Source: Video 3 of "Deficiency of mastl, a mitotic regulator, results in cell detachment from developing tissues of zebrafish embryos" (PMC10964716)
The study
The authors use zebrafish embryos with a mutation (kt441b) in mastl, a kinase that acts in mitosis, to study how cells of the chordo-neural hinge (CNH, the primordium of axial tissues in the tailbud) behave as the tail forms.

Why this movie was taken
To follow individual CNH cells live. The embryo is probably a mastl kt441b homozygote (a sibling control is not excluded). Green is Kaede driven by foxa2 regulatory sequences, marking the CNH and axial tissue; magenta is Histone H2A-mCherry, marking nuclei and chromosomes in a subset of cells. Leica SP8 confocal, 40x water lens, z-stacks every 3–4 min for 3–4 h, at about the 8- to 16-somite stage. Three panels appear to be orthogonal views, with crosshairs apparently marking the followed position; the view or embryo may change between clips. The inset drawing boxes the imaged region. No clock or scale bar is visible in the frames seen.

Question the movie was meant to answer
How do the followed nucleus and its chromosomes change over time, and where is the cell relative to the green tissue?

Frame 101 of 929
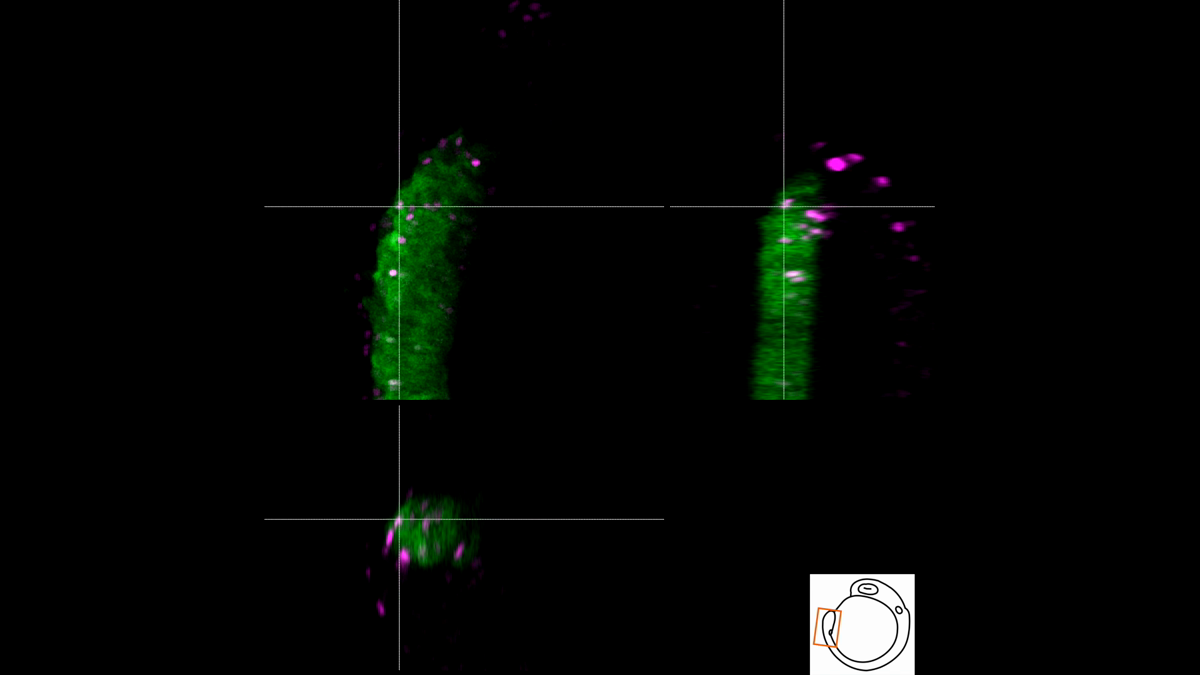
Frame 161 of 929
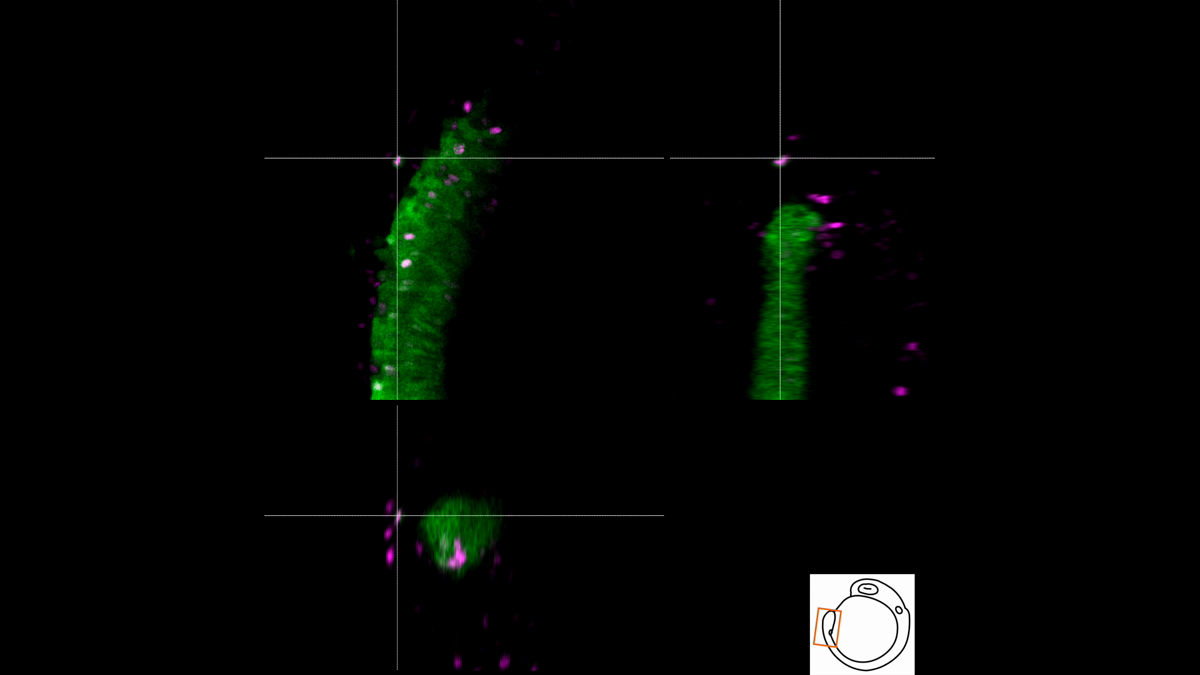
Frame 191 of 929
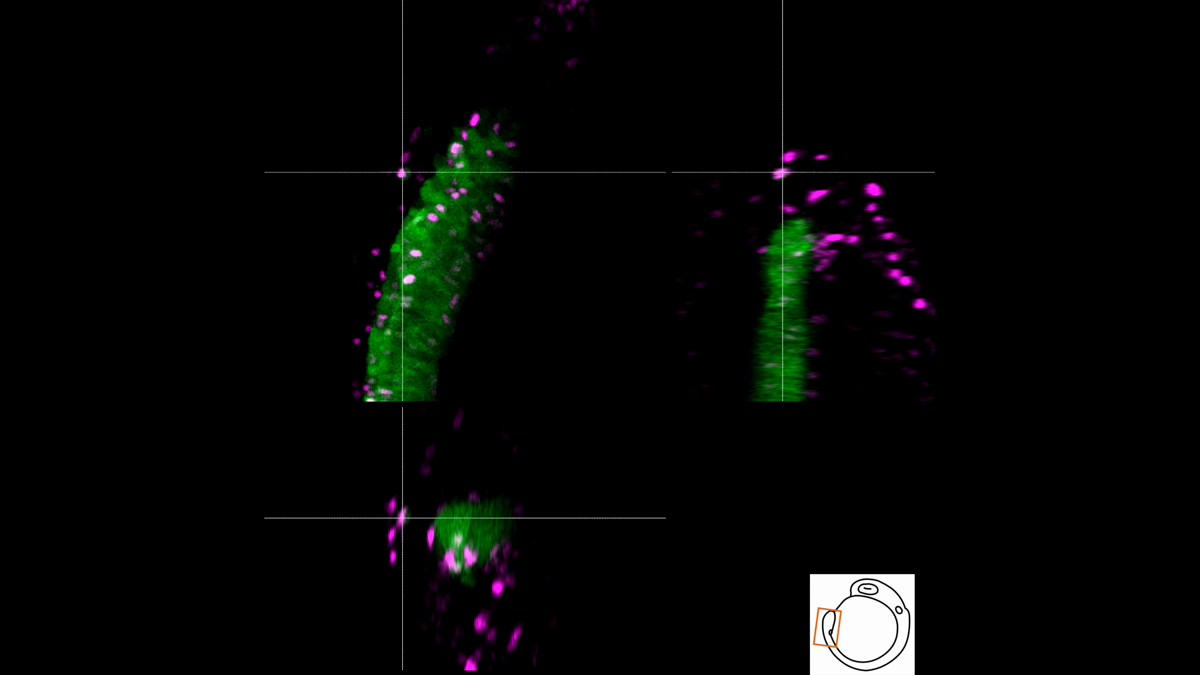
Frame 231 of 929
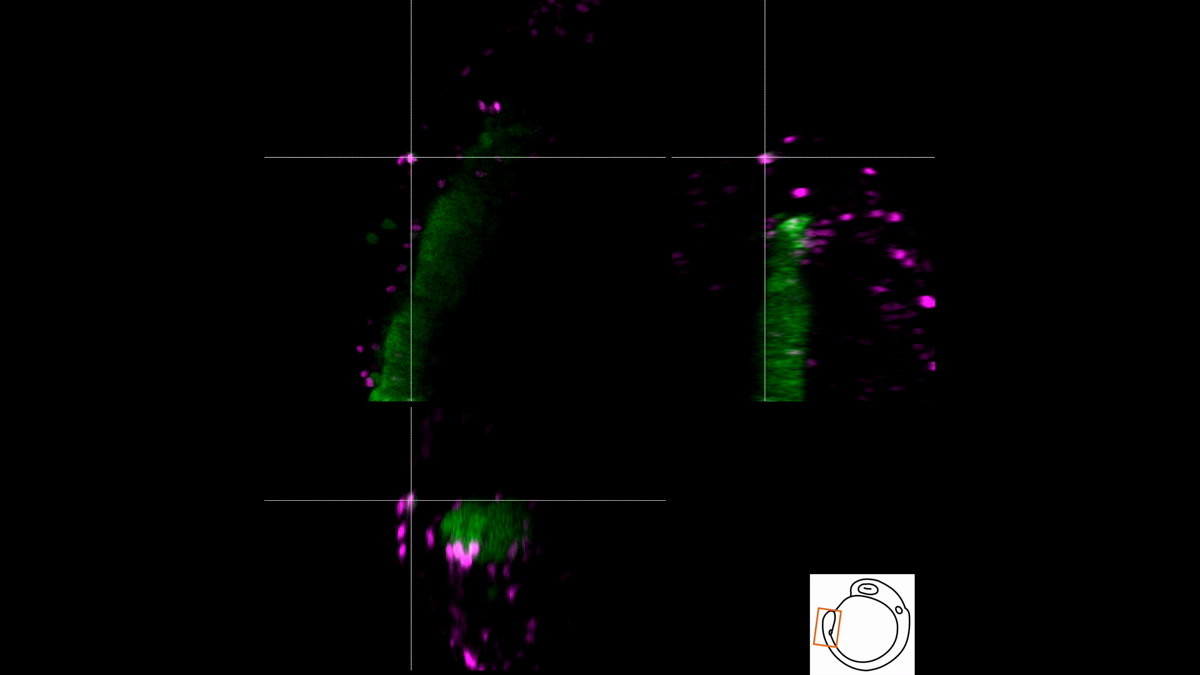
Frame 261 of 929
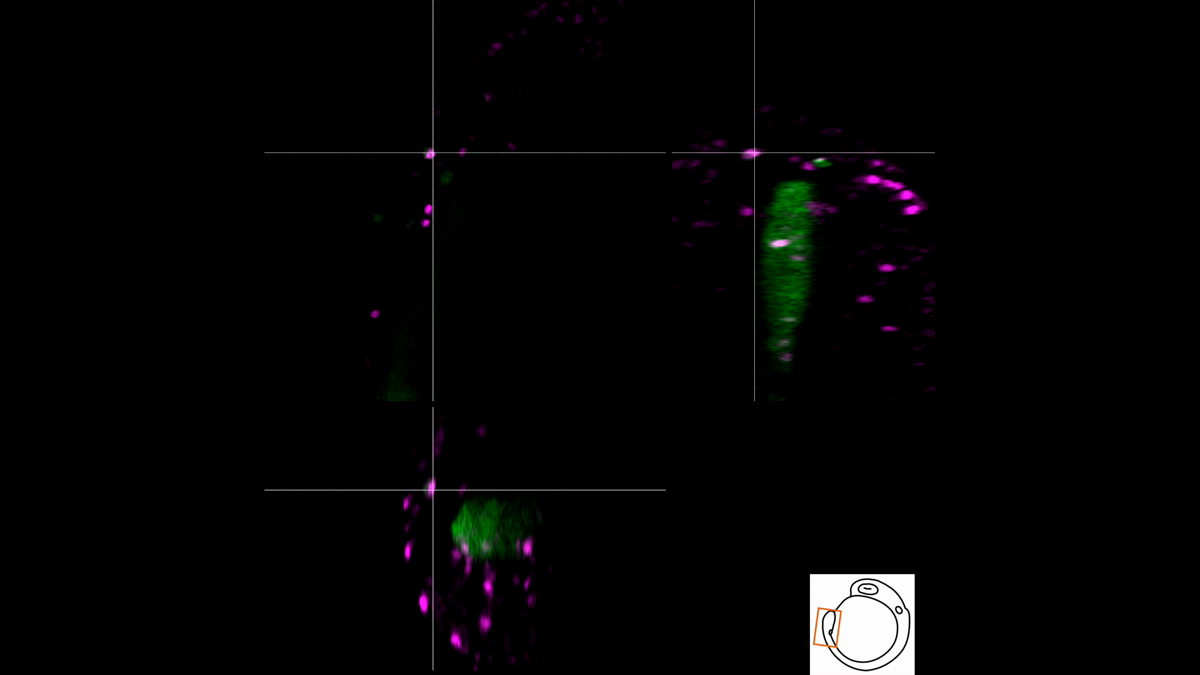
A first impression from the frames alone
Both probable sisters go out and come back, on different schedules and to different end points. Seen: the followed cell exits, climbs above the rod's upper face, wanders, and later comes back to the rod's lateral edge. The probable sister is seen outside at 281-316 and against the rod by about 591. The companion recording, as described in the notes, ends with the sister embedded in Kaede tissue. Inference: leaving the hinge may be reversible, with recapture depending on position or adhesion, and a defect inherited from the mother cell could explain why both leave. Bending of the rod may bring it back under a passively carried cell.

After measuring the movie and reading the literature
Both daughter cells leave; only one rejoins
In a zebrafish mutant with faulty cell division, both daughters of one cell leave the growing tail core; one goes back in and the other drifts back close to the core but stays outside, as the authors themselves report.

When a cell of the chordo-neural hinge (CNH) divides badly in a mastl mutant, do its daughters leave for good? Here 2 of 2 daughters leave and 1 of 2 comes back in. The cause of leaving, the cause of return and any role of adhesion are untested.

The cells are true sisters: Videos 2 and 3 share one crosshair track for six time points and then split. The bright nucleus the first reader noticed outside near frame 281 is where Video 2 places the sister.

I measured distance to the edge of the Kaede rod at two thresholds. The followed cell leaves at about time point 12-13, is farthest at 42 (58 px in XZ, 82 in ZY) and falls back to roughly one cell diameter. From time point 66 it is inside in 0 of 27 time points in either depth section. Against this, it reads inside in 7 of 27 in the XY view, at the lower threshold only, where it meets the tip of a green tongue. The sister leaves later, gets about 30 px away, and from 66 on is inside in 26 of 26 time points in both depth sections. The different schedules and end points are confirmed; 'both come back' is not.

Does the cell move, or the tissue? Relative to flanking nuclei, the followed cell moves out and then rodward. It exceeds every tracked neighbour in two of four windows (n=12 and 6) and lies within their range in the other two; late in the movie it drifts away again. The sister never exceeds its neighbours. Active return is therefore unproven, and carriage or engulfment remains open.

Return does not simply follow the end of mitosis. The sister is already approaching at 119 min, when Fig. 5C still marks its chromosomes condensed, and Supplementary Fig. S3 lists two other cells that enter while condensed. I withdraw my earlier suggestion that distance at decondensation decides the outcome.

The paper reports the finding. Fig. 5C shows this pair and says one daughter returned; Fig. S3 tabulates re-entry, 8 of 21 tracked cells by my sum. In the other pair (Videos 4 and 5) one cell ends far outside and one stays beside the rod, so 0 of 2 pairs show double re-entry. Rejoining after division is also known in fly epithelia and confined MDCK cells, and rounded zebrafish skin cells reintegrate. What remains is a distance curve for one published pair.

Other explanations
(1) Both sisters re-enter: about 5%. For: 7 of 27 XY contacts at 25%. Against: 0 of 27 in XZ and ZY at both thresholds.
(2) Passive carriage, rod bending or engulfment is a major contributor: about 50% for the sister, about 35% for the followed cell. For: sister motion is within the neighbour range in all four windows; followed-cell motion is within it at t55-66 and t67-79. Against: followed cell exceeds all tracked neighbours at t35-42 and t43-54, but with n=12 and n=6.
(3) Display scaling or stage re-centring: under 3%; jumps are shared by neighbours, and thresholds are set per frame.
(4) Unrelated cells: under 3%.
(5) Manual tracking switched nuclei: about 5%; positions are sometimes held for several time points, but a nucleus lies under the crosshair in the crops.

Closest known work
Nearest: PMC10964716 (source, opened): same cells and same outcome. What is left beyond it is only distance curves and the neighbour-frame comparison, for one pair.
PMC11075550 (opened, passages): fly epithelial daughters born out of the tissue plane reintegrate through Fas2/Neuroglian; differs in being an epithelium with normal mitosis.
PMC4696517 (opened, passages): confined MDCK cells leave to divide and both daughters return; differs in normal mitosis and culture.
PMC8496789 (opened, passages): rounded zebrafish peridermal cells reintegrate with Grhl3/E-cadherin; not mitotic, not detached.

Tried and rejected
Withdrawn: 'return follows decondensation' and 'distance at decondensation (30 against 55-60 px) decides re-entry', because the sister's return began before decondensation. Withdrawn as support for active return of the sister: its motion is within the neighbour range. Rejected: XY-only rod distance at about t24-55 (rod out of plane); raw crosshair motion (stage jumps); neighbour registration before about t34 (unreliable sums); Video 4 negative readings (threshold error). Seven literature searches found no paired detached sisters rejoining vertebrate axial tissue other than in the source; a search limited to titles and abstracts cannot prove absence.

